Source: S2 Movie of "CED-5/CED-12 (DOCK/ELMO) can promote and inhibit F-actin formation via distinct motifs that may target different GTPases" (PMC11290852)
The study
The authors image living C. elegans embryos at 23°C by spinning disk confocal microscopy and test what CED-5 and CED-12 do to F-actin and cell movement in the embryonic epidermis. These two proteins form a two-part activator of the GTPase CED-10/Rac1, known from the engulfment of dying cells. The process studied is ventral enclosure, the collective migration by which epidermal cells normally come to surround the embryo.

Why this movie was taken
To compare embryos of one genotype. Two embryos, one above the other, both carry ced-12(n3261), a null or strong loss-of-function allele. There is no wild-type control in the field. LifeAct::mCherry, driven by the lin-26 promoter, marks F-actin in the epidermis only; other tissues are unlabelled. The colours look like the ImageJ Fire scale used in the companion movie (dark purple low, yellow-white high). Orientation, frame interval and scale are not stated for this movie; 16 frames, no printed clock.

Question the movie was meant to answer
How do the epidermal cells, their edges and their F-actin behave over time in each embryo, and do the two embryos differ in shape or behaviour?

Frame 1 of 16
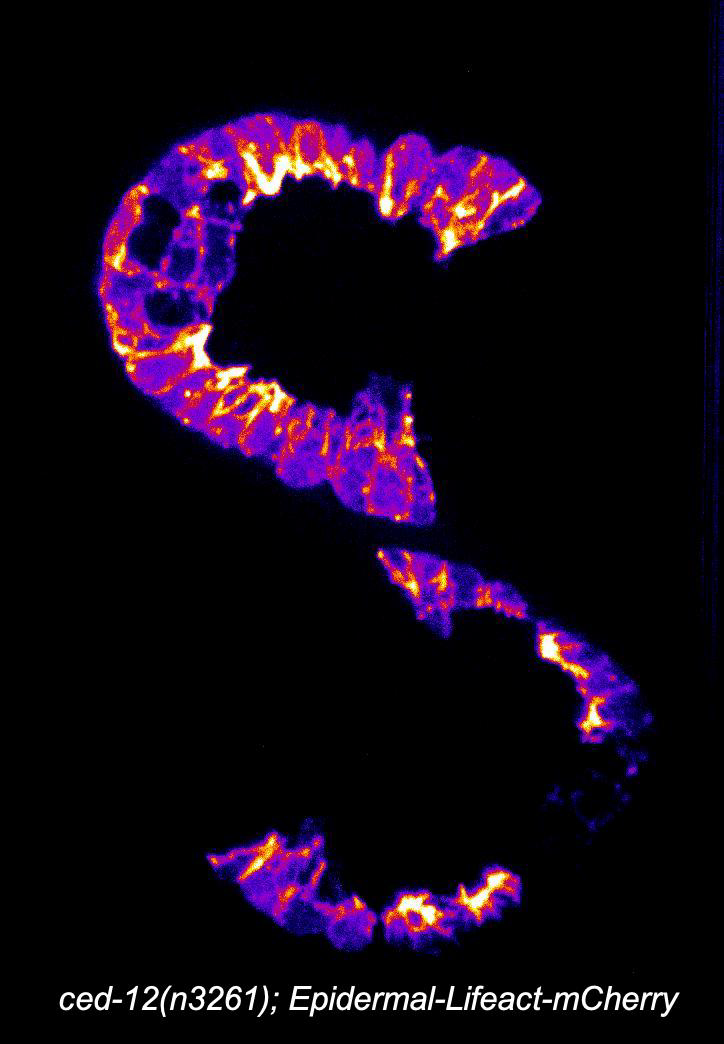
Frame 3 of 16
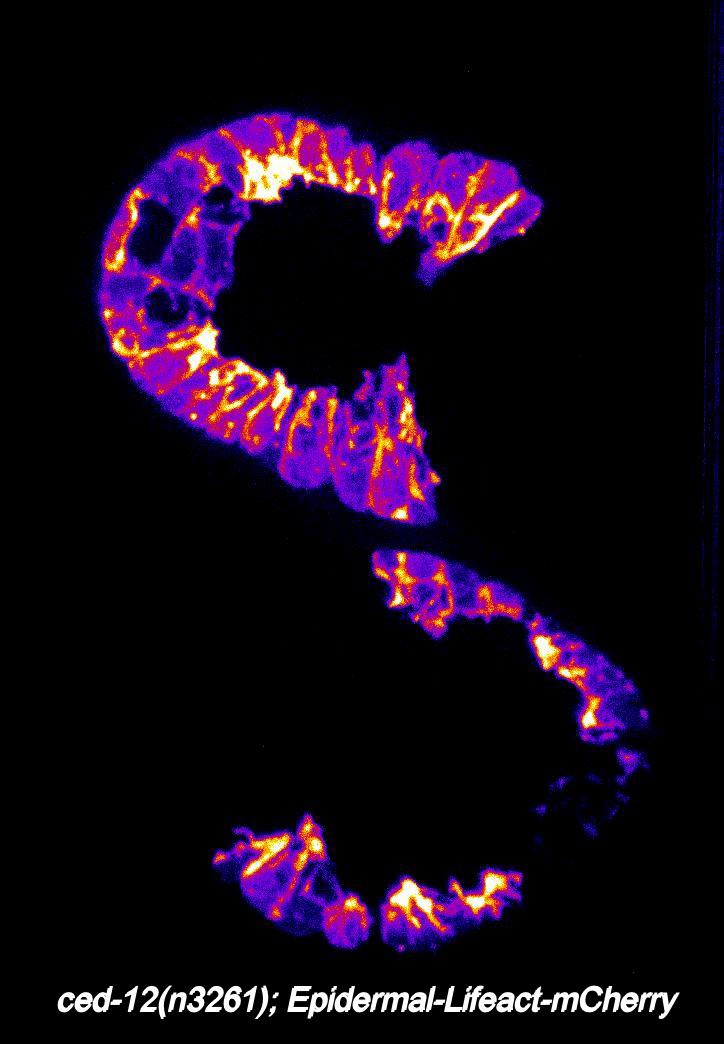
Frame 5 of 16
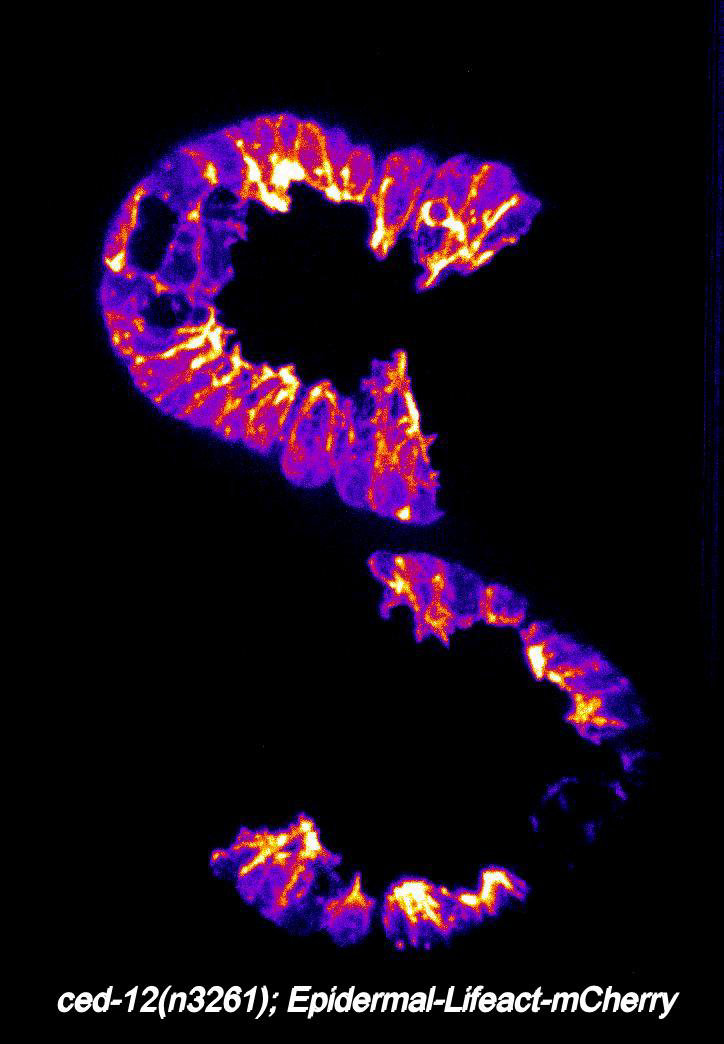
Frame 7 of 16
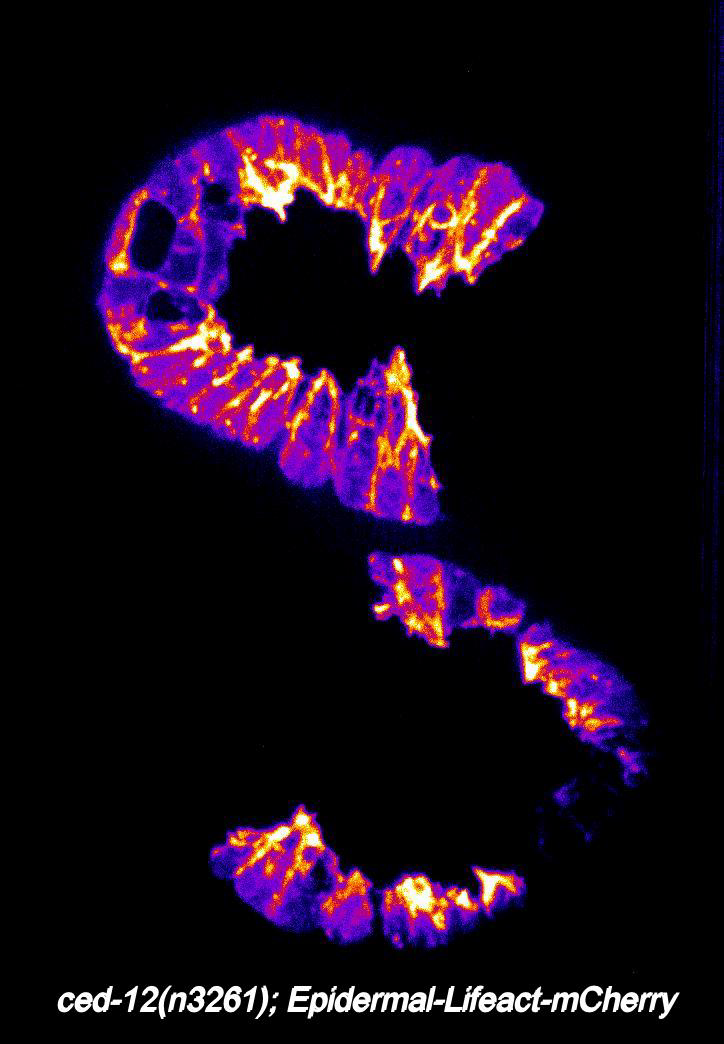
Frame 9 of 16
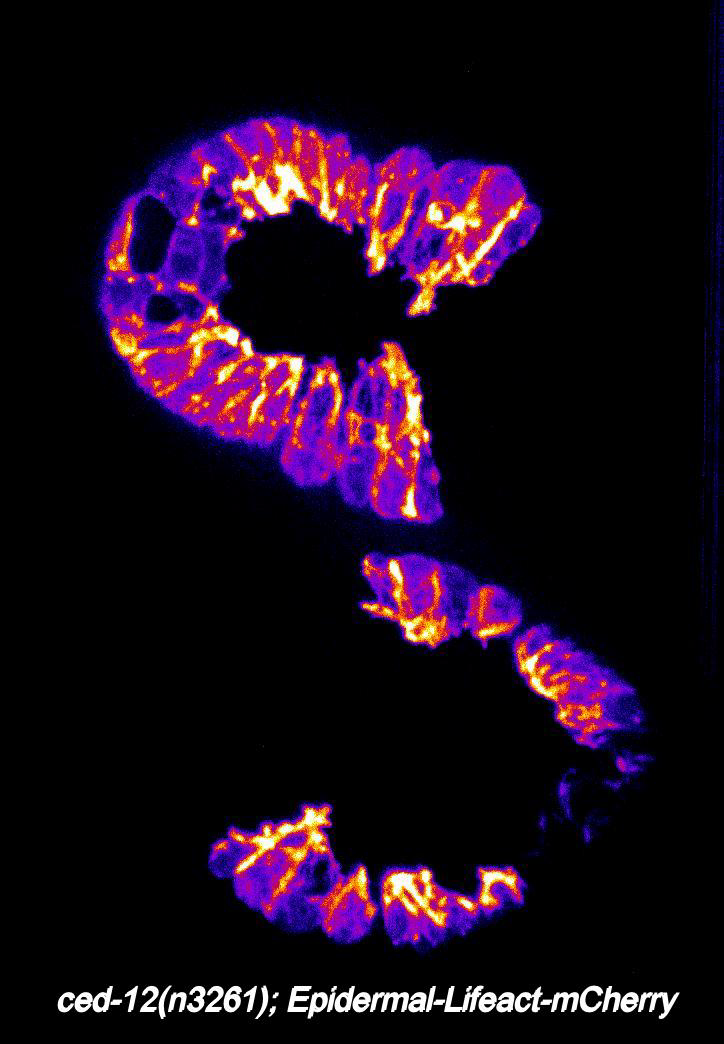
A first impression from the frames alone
A transient F-actin ring assembles, peaks and breaks into foci in one migrating leading cell. Seen: a faint arc at frames 3-4 becomes a closed ring with a dark centre at frames 5-6, dims at 7-8 and is replaced by bright foci at 9, staying at nearly the same place while the tip in front of it changes shape. Known: CED-5/CED-12 act with Rac in engulfment, and actin rings form around phagocytic cups, macropinosomes and some extruding cells. Inference: this could be an actin-coated vacuole, an abortive engulfment attempt or a neuroblast or corpse pressing against the epidermis. An engulfment-like actin structure in a ced-12 null would be unexpected. It is a single event, and a passing cell profile in one focal plane remains possible.

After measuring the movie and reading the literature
Actin ring is probably a known engulfment cup
A short-lived actin ring in one mutant worm embryo looks like a skin cell swallowing a dying neighbour, an event the authors already show and measure in this mutant, although no dying-cell marker was filmed here.

The tests that would settle this cannot be run: the embryo was filmed without a corpse marker, membrane marker or released z-stack. So the ring is seen; that it surrounds a corpse is inferred.

During ventral enclosure the migrating epidermal cells also engulf dying neighbours. Three, C1-C3, die on the ventral side at about 330 minutes and are each taken up by a ventral epidermal cell. Actin clusters around a corpse early in engulfment and leaves once it is inside.

In one of the two ced-12 null embryos here, an arc at frames 2-4 becomes a dark-centred ring at 5-7, opens to a crescent at 8, condenses to a focus at 9 and is gone by 10-11. Its centre moves only a few pixels over frames 4-7, with ring contrast peaking at frame 6 and no change in whole-embryo brightness. The centre fills at frame 9.

Across both movies I count, by eye, a clear arc or ring ending in a bright spot in 3 of 5 embryos: the control, the GAP mutant and this null. Among nulls it is 1 of 3; enlarged views of the S1 null show none, nor does the lower embryo here. That is compatible with weaker actin at null corpses, but also with missed timing or focus, and it supports no claim about nulls in general. Two automatic ring detectors could not replace the eye: both gave high scores to ordinary cell hollows, scored the S1 null as high as the control, and failed to single out visible control rings.

The source paper shows this kind of structure. In Fig 4A the same F-actin reporter forms rings that coincide with the corpse receptor CED-1::GFP, including in ced-12(n3261); Fig 4B measures them, and Fig 4D shows them in the same colours. Actin is reduced in the null, not absent. So an engulfment-like ring in a ced-12 null is not unexpected, contrary to the first reader's premise. Whether this one was abortive is untested; it ends much as the control's does.

One observation sits awkwardly: this ring is as bright as neighbouring borders, whereas the published null ring is faint. The display is clipped, so this cannot be compared with control.

A corpse cup remains the best reading at about 85%, with an out-of-focus cell outline, an empty vacuole or a truly failed attempt as the alternatives. The S2 caption does not mention the ring. What is left as new is the time course of one ring in one embryo, which is minor.

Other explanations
1. Outline of another epidermal cell passing through focus (about 6%). For: focal plane unspecified, arc already present at frame 2, no z-stack; irregular hollows give comparable detector scores. Against: stable dark centre over frames 4-7, crescent then bright focus, similar sequence in control and GAP mutant.
2. Macropinosome or actin-coated vacuole without a corpse (about 4%). Geometry cannot exclude it; for a corpse: place, timing and CED-1-positive rings in Fig 4A.
3. Engulfment that aborts because ced-12 is lost (about 4%). Loss at frame 10 could be failure, closure or defocus. Against its being diagnostic: the control ends in a compact spot and the GAP mutant's upper spot also vanishes at frame 12. Untested.
4. Display artefact (about 1%). The structure persists for several frames at a fixed place.

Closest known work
Nearest: PMC11290852 (source, opened): same reporter, allele and cells, F-actin rings around C1-C3. Left as new: only the frame-by-frame history of one ring in one null embryo.
PMC6107108 (opened, passages): C1-C3 engulfed by named ventral epidermal cells; GFP::moesin marks polymerised actin under pseudopods; residual engulfment persists when both canonical pathways are inactivated. Different reporter.
PMC2751444 (opened, passages): ACT-5::GFP clusters on corpses early in engulfment and disappears once they are engulfed. Shown there in ced-6 with mtm-1 RNAi, not as a time series in ced-12 in the passages read.
PMC8769646 (opened, passages): C1-C3 die ventrally at about 330 min and are engulfed by ventral epidermal cells; about autophagosomes, not actin.
PMC7710025 (opened, word search): same group's enclosure study; no corpse rings found.

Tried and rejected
Full-ring detector: elsewhere in S2 scores up to 96; in S1 it scored only 3-28 in fixed boxes on visible control and GAP crescents, and 14-43 in the null boxes, i.e. as high or higher in the null. That runs against the visual impression but mostly reflects cell hollows; no negative is drawn.
Half-ring detector over leading-cell regions: landed on the visible control ring only at frame 12, score 0.50, not above other control positions; null embryo 0.36-0.74, GAP 0.35-0.59. It failed its positive control, so the count across embryos is by eye. It also crashed on the two regions of the lower S2 embryo, which were therefore judged by eye only.
On S2's own other flank it reached 0.88 in one frame, higher than the ring, at a position that was not stable.
Faint second outline on S2's opposite flank, frames 12-16: first detector 26-32 (frames 15-16), not confirmed by the half-ring detector; not counted.
Peak relative to 90th percentile: control about 1.0-2.6, GAP 1.3-2.5, S2 1.22-1.29. Clipping caps S2 near 1.25; the disc catches adjoining borders; not a valid strength test.
Lifetime in minutes and exact size: not testable, no interval or scale for S2.

